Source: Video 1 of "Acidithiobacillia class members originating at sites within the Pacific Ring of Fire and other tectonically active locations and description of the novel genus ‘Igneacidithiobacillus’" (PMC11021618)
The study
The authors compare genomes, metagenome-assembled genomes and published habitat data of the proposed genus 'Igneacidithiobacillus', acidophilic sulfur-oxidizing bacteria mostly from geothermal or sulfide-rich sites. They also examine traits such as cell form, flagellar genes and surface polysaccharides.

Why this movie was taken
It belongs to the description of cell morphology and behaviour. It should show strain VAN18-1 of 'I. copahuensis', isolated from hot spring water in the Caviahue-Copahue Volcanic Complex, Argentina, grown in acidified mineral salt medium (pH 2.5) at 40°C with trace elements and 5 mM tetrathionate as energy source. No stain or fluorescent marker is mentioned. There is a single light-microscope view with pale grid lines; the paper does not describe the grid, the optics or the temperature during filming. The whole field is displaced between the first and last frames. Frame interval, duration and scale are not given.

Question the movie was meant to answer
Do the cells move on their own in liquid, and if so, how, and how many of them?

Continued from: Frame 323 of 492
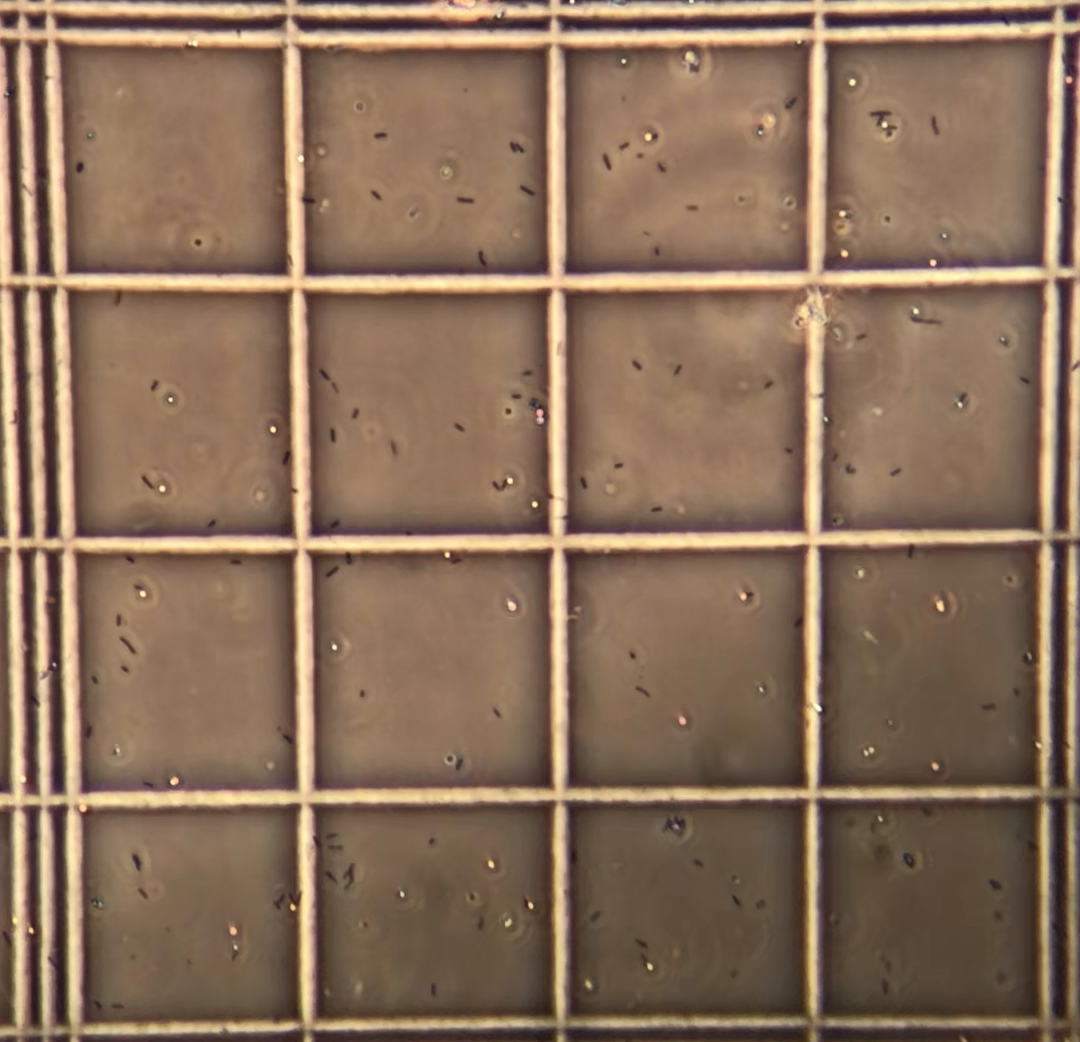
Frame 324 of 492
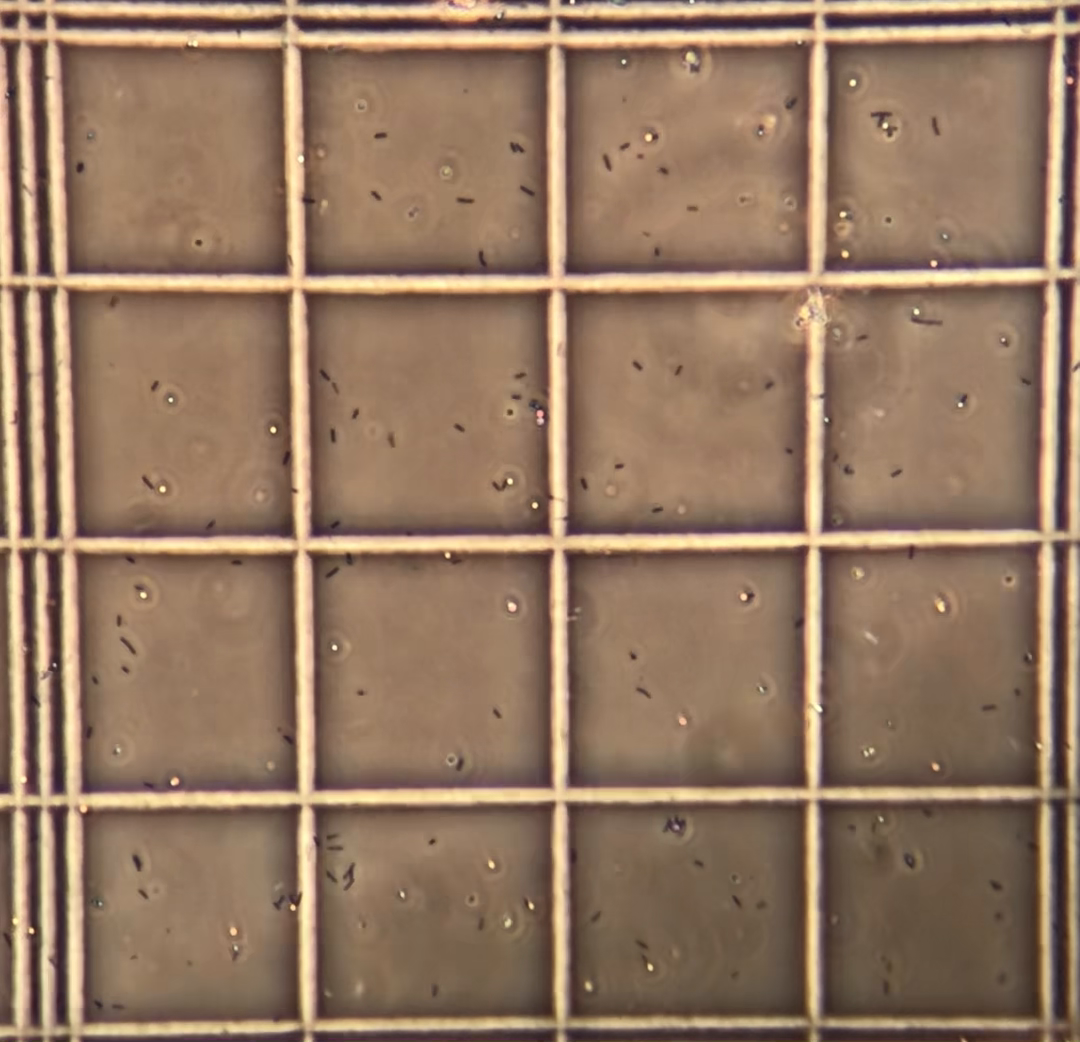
The swimmer in the second row's second square keeps running: its rod advances a little over half a cell length toward the upper grid line and slightly toward the first column, while the parked rods around it hold their places. Its body turns more upright, closer to that heading, as expected if flagella push it lengthwise, though none is visible.

The rod just below the top grid line of the first square, having crossed that line, also shifts by about half a cell length, down and away from the second column. The rod above the cluster in the second square moves a similar amount away from the third column. One step alone could be Brownian, but each continues the run seen just before, and the different headings argue against one shared stream.

Cells toward the lower right regain contrast in place, so they had not left. Nearly all other cells remain parked.

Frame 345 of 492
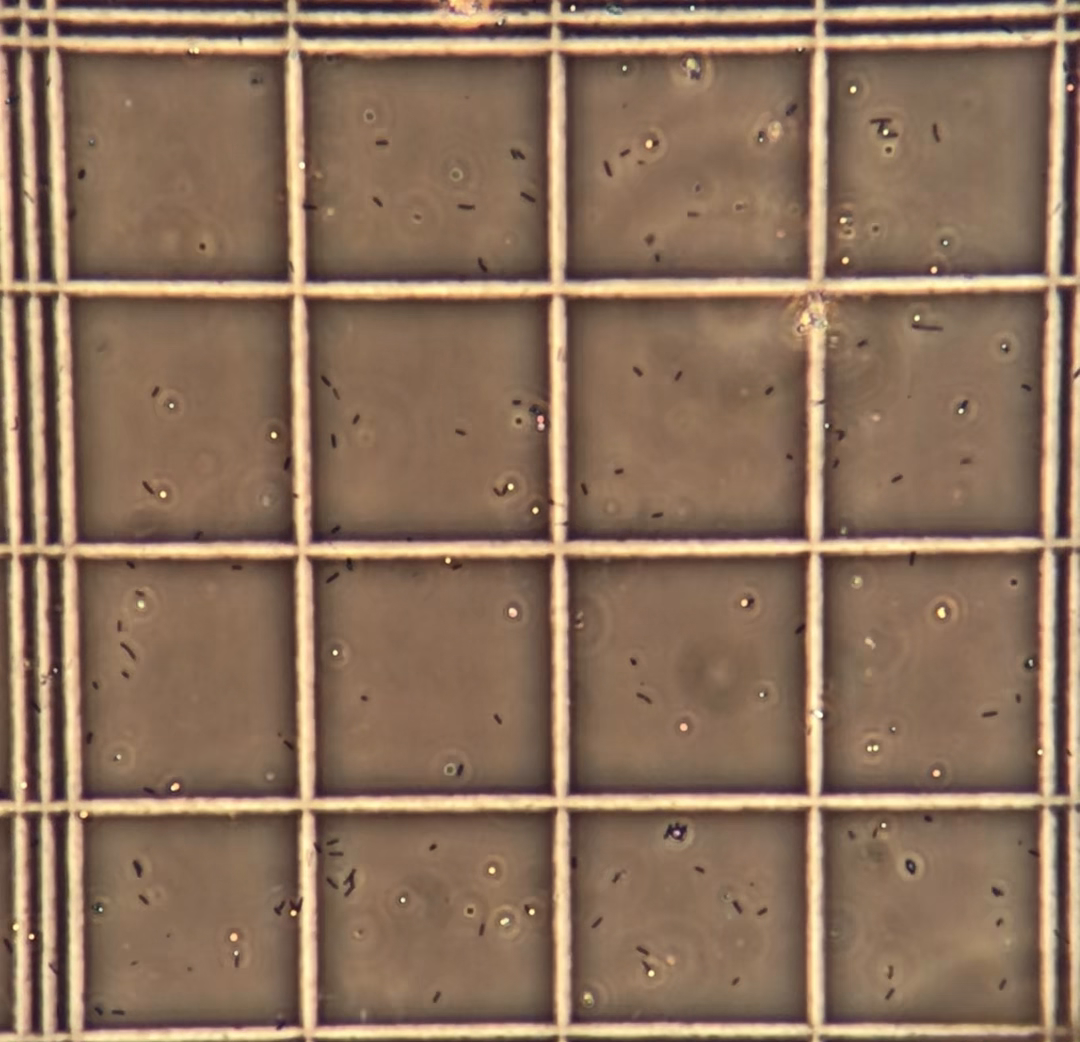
The second-row swimmer sustains its run: the rod in the second square continues toward the upper grid line and toward the first column, about nine cell lengths, almost straight, until it is lost at the first-column line. The parked rods along its path keep their places, so flagellar propulsion still fits. The rod above the cluster turns clockwise and climbs about eight cell lengths to the upper line of that square.

In the fourth column, the curved cell goes through the bottom of a small clockwise loop and rises again, about three cell lengths from where it was, while a straight rod enters from the far side of that square and runs toward the third column. The rod in the first square stops its descent just above the lower grid line and creeps along it by only about a cell length, slower than before, so a swimmer can nearly stall and then resemble the parked cells. A large, very blurred shape in the third row shifts its place as lighting and view change, so it is probably in the optics and says nothing about flow.

The low bottom-row rod makes one full clockwise turn in place, and most cells remain parked.

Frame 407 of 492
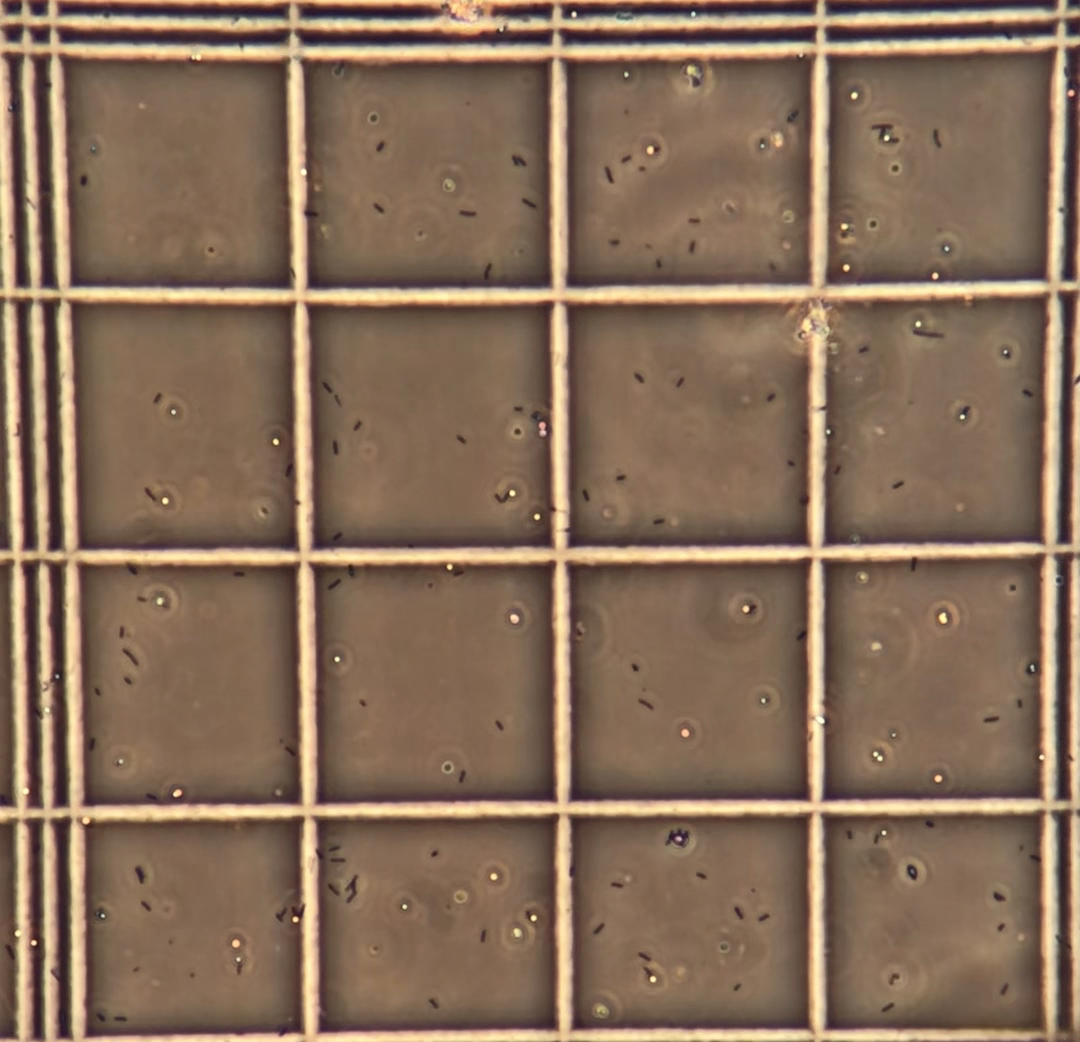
Swimming is at its busiest, with up to eight cells travelling at once past a parked majority of about a hundred. The longest run goes from the top row's first square down through the second row, about thirty-eight cell lengths, and bends clockwise to leave along the lower line. Another rod climbs in the third row's second column and arches clockwise into the third, about twenty-six. In the top row's third square, one rod crosses almost straight through, while another comes into focus and circles clockwise where the earlier circling rod had been.

The curved cell completes a clockwise loop in the second row's fourth column and passes back behind the line into the third, where it is emerging at the end. A straight rod crosses the same fourth square and reaches that line. The rod that had stalled low in the first square picks up again and runs about ten cell lengths toward the first-column edge, so stopping was not permanent for this cell.

A bright particle in the third row's first square drifts little more than a cell length over the whole interval, which shows how far these paths exceed passive movement. The low bottom-row rod makes more than two clockwise turns in place; the second-row rod hardly turns.

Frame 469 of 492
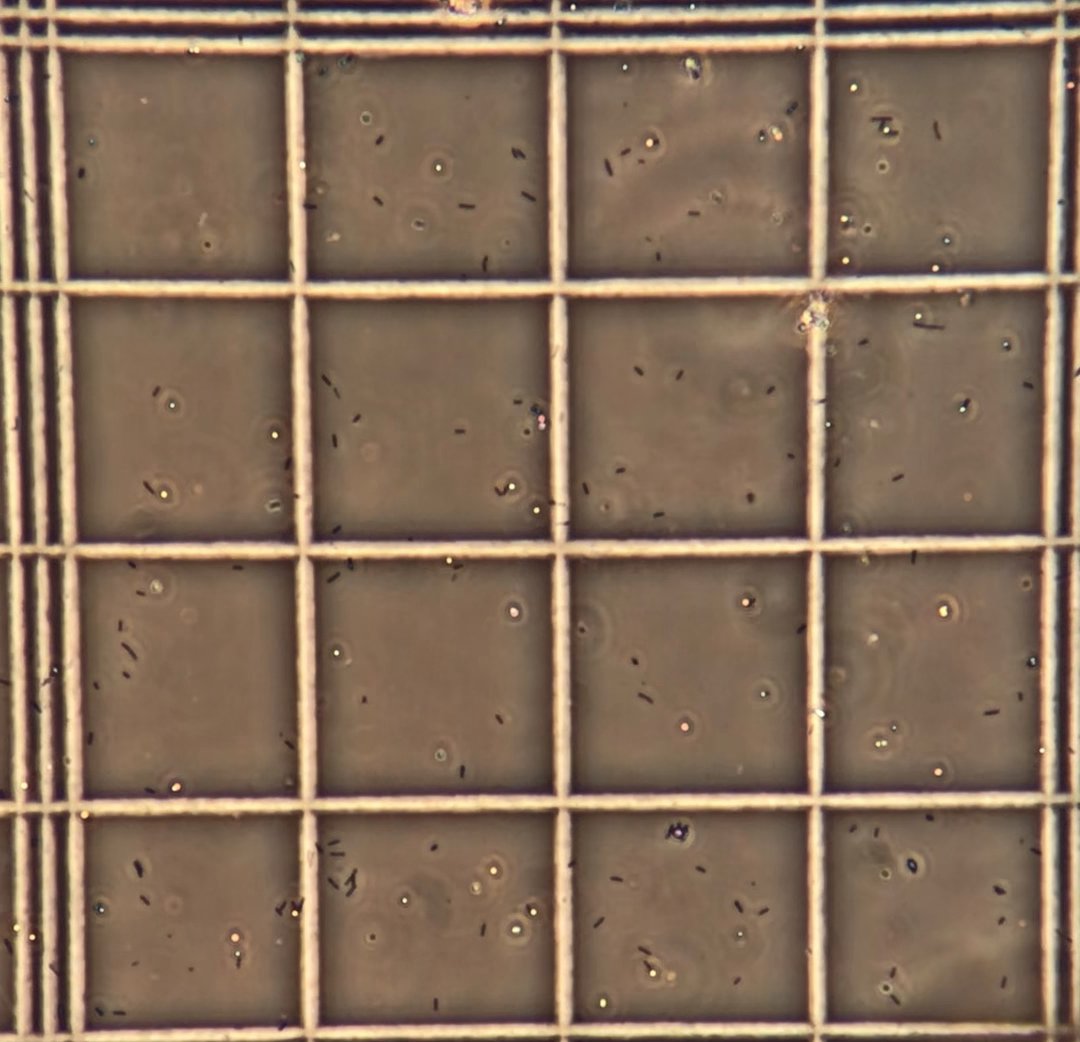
The curved swimmer is back in the second row's third square and traces another clockwise loop. It comes out from behind the fourth-column line low in that square, climbs away from the lower grid line, crosses toward the fourth column, touches the line's edge, then passes near the lower line and heads back toward the second column. Parked cells beside it do not move. Its crossing from the fourth column can be followed, so this is the first swimmer, still circling. Counter-rotation of body and flagellum beside the glass remains the likely cause, with the bent body perhaps adding to the turning.

The rod that circled in the top row's third square breaks out and runs down across the line and through the second row, about twenty-two cell lengths, then hooks clockwise into the second-column side of that square. Rods in the first column also make long runs: one comes up into focus beside a bright particle in the third row and curves clockwise for sixteen, another arcs across the second row for fifteen. A rod crosses the bottom row's fourth square nearly straight.

The low bottom-row rod makes two more clockwise turns in place, a bright particle in the top row drifts about a cell length, and most cells stay parked.

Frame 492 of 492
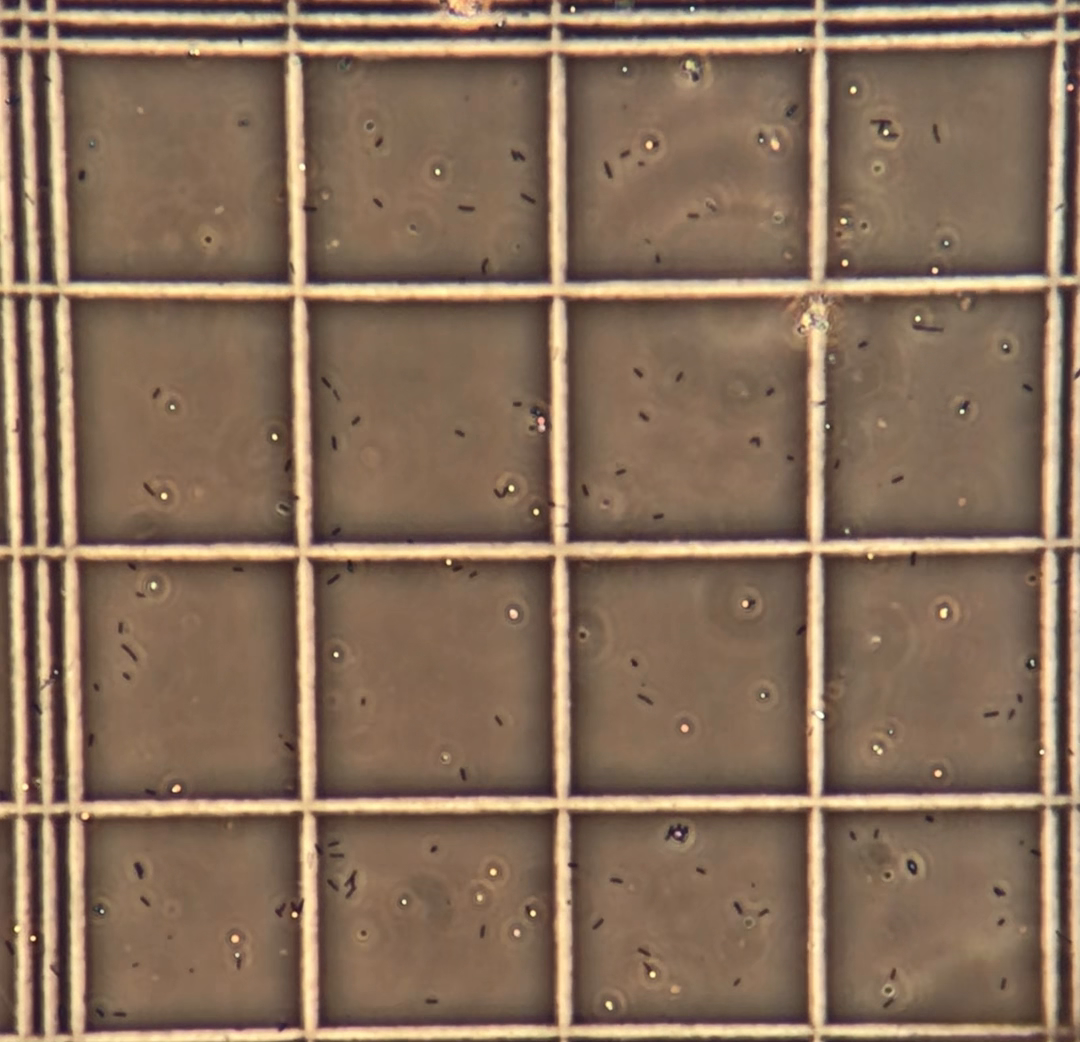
The curved swimmer makes another clockwise turn, so the movie ends with its self-propulsion still evident. In the second row's third square, the bent cell first slants away from the lower grid line and toward the second column, then climbs and veers back toward the fourth column. It ends about four cell lengths higher, with its neighbours still parked. This repeated turning fits counter-rotation of body and flagellum beside the glass, though no flagellum is visible.

In the same square, a rod comes out from the second-column line partway through and travels about five cell lengths toward the fourth column, bending downward. It is probably the one that went behind that line lower down, now coming round on a clockwise arc. The low bottom-row rod adds more than one clockwise turn in place, the second-row rod hardly turns, and some particles drift about a cell length.

Overall, a few cells swim, probably by flagella, at least one spins as if tethered by one, and most remain parked. That majority may include attached or inactive cells, so the visible fraction does not show how many could swim.

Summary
The system is a sulfur-oxidizing bacterium that, in its growth medium, draws energy from tetrathionate. In flagellated bacteria the resulting proton gradient can also turn flagella, and the relative Acidithiobacillus caldus carries a single polar one [PMC6543871]. About a hundred rods stayed parked beside the grid from frame 1 to frame 492, probably settled on or near the glass. A small, changing minority swam past them on smooth paths, from the first frames onward, at roughly 0.2 to 0.7 cell lengths per frame. A bent cell in the second row circled clockwise throughout, first in the third column, then across the grid line in the fourth (about 281–386), then back in the third. A straight rod in the second row's first square made about three circles (138–297), and another left a cluster at about 178 and looped twice. Swimming was busiest at about 345–365. Particles drifted only a cell length or two over the film. Looping fits flagellar propulsion near a surface, where counter-rotation of body and flagellum bends the path [PMC4438609]. At least one parked rod also spun in place almost always in one sense. The frame interval is unknown, so speeds in real time cannot be given.

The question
Yes, some cells move on their own: sustained, turning tracks of up to thirty-eight cell lengths pass stationary neighbours on different headings. Brownian jitter, settling or one shared stream does not explain them. The manner is smooth running with gradual turns, mostly clockwise circling, sometimes loosening into a nearly straight run, with the body often aligned with its heading. Flagella are the likely motor, but none is visible, and no inhibitor or dead-cell control is shown. Two to six cells usually swim at once, at most about eight, against about a hundred parked, so a few percent at any moment. Cells out of focus or behind grid lines are missed, one swimmer stalled and resumed, and one took off from beside a cluster, so the fraction able to swim may be larger.

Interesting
Every loop turns clockwise in this view, in at least half a dozen cells in different squares, and no track makes a sustained turn the other way. This could mean a fixed flagellar handedness acting beside one surface. I am sure of the shared sense, less of its cause, as image orientation is unknown. Filming at the upper and lower glass would test it: the sense should reverse in a fixed view.

One of the most persistent swimmers is bent, although most cells are straight, and it completes about eight turns or more. It could be a curved cell or a joined pair that swims before separating, and the bend may tighten its circles. I am fairly sure of the shape, unsure of its nature. High-magnification imaging with a membrane stain and electron microscopy would tell.

One rod low in the bottom row makes about sixteen net clockwise turns around one spot, with one clear brief reversal, and a small cell in the third row's second column also spins quickly. A second-row rod wavers, turns steadily for about three turns (109–251), then nearly stops. Thermal rotation would wander both ways, so these look like cells tethered by a flagellum and spun by its motor, as in tethered-cell assays [PMC6079164]. I am confident for the first, less for the others. A proton uncoupler should stop motor-driven turning, and gentle flow would test the tether.

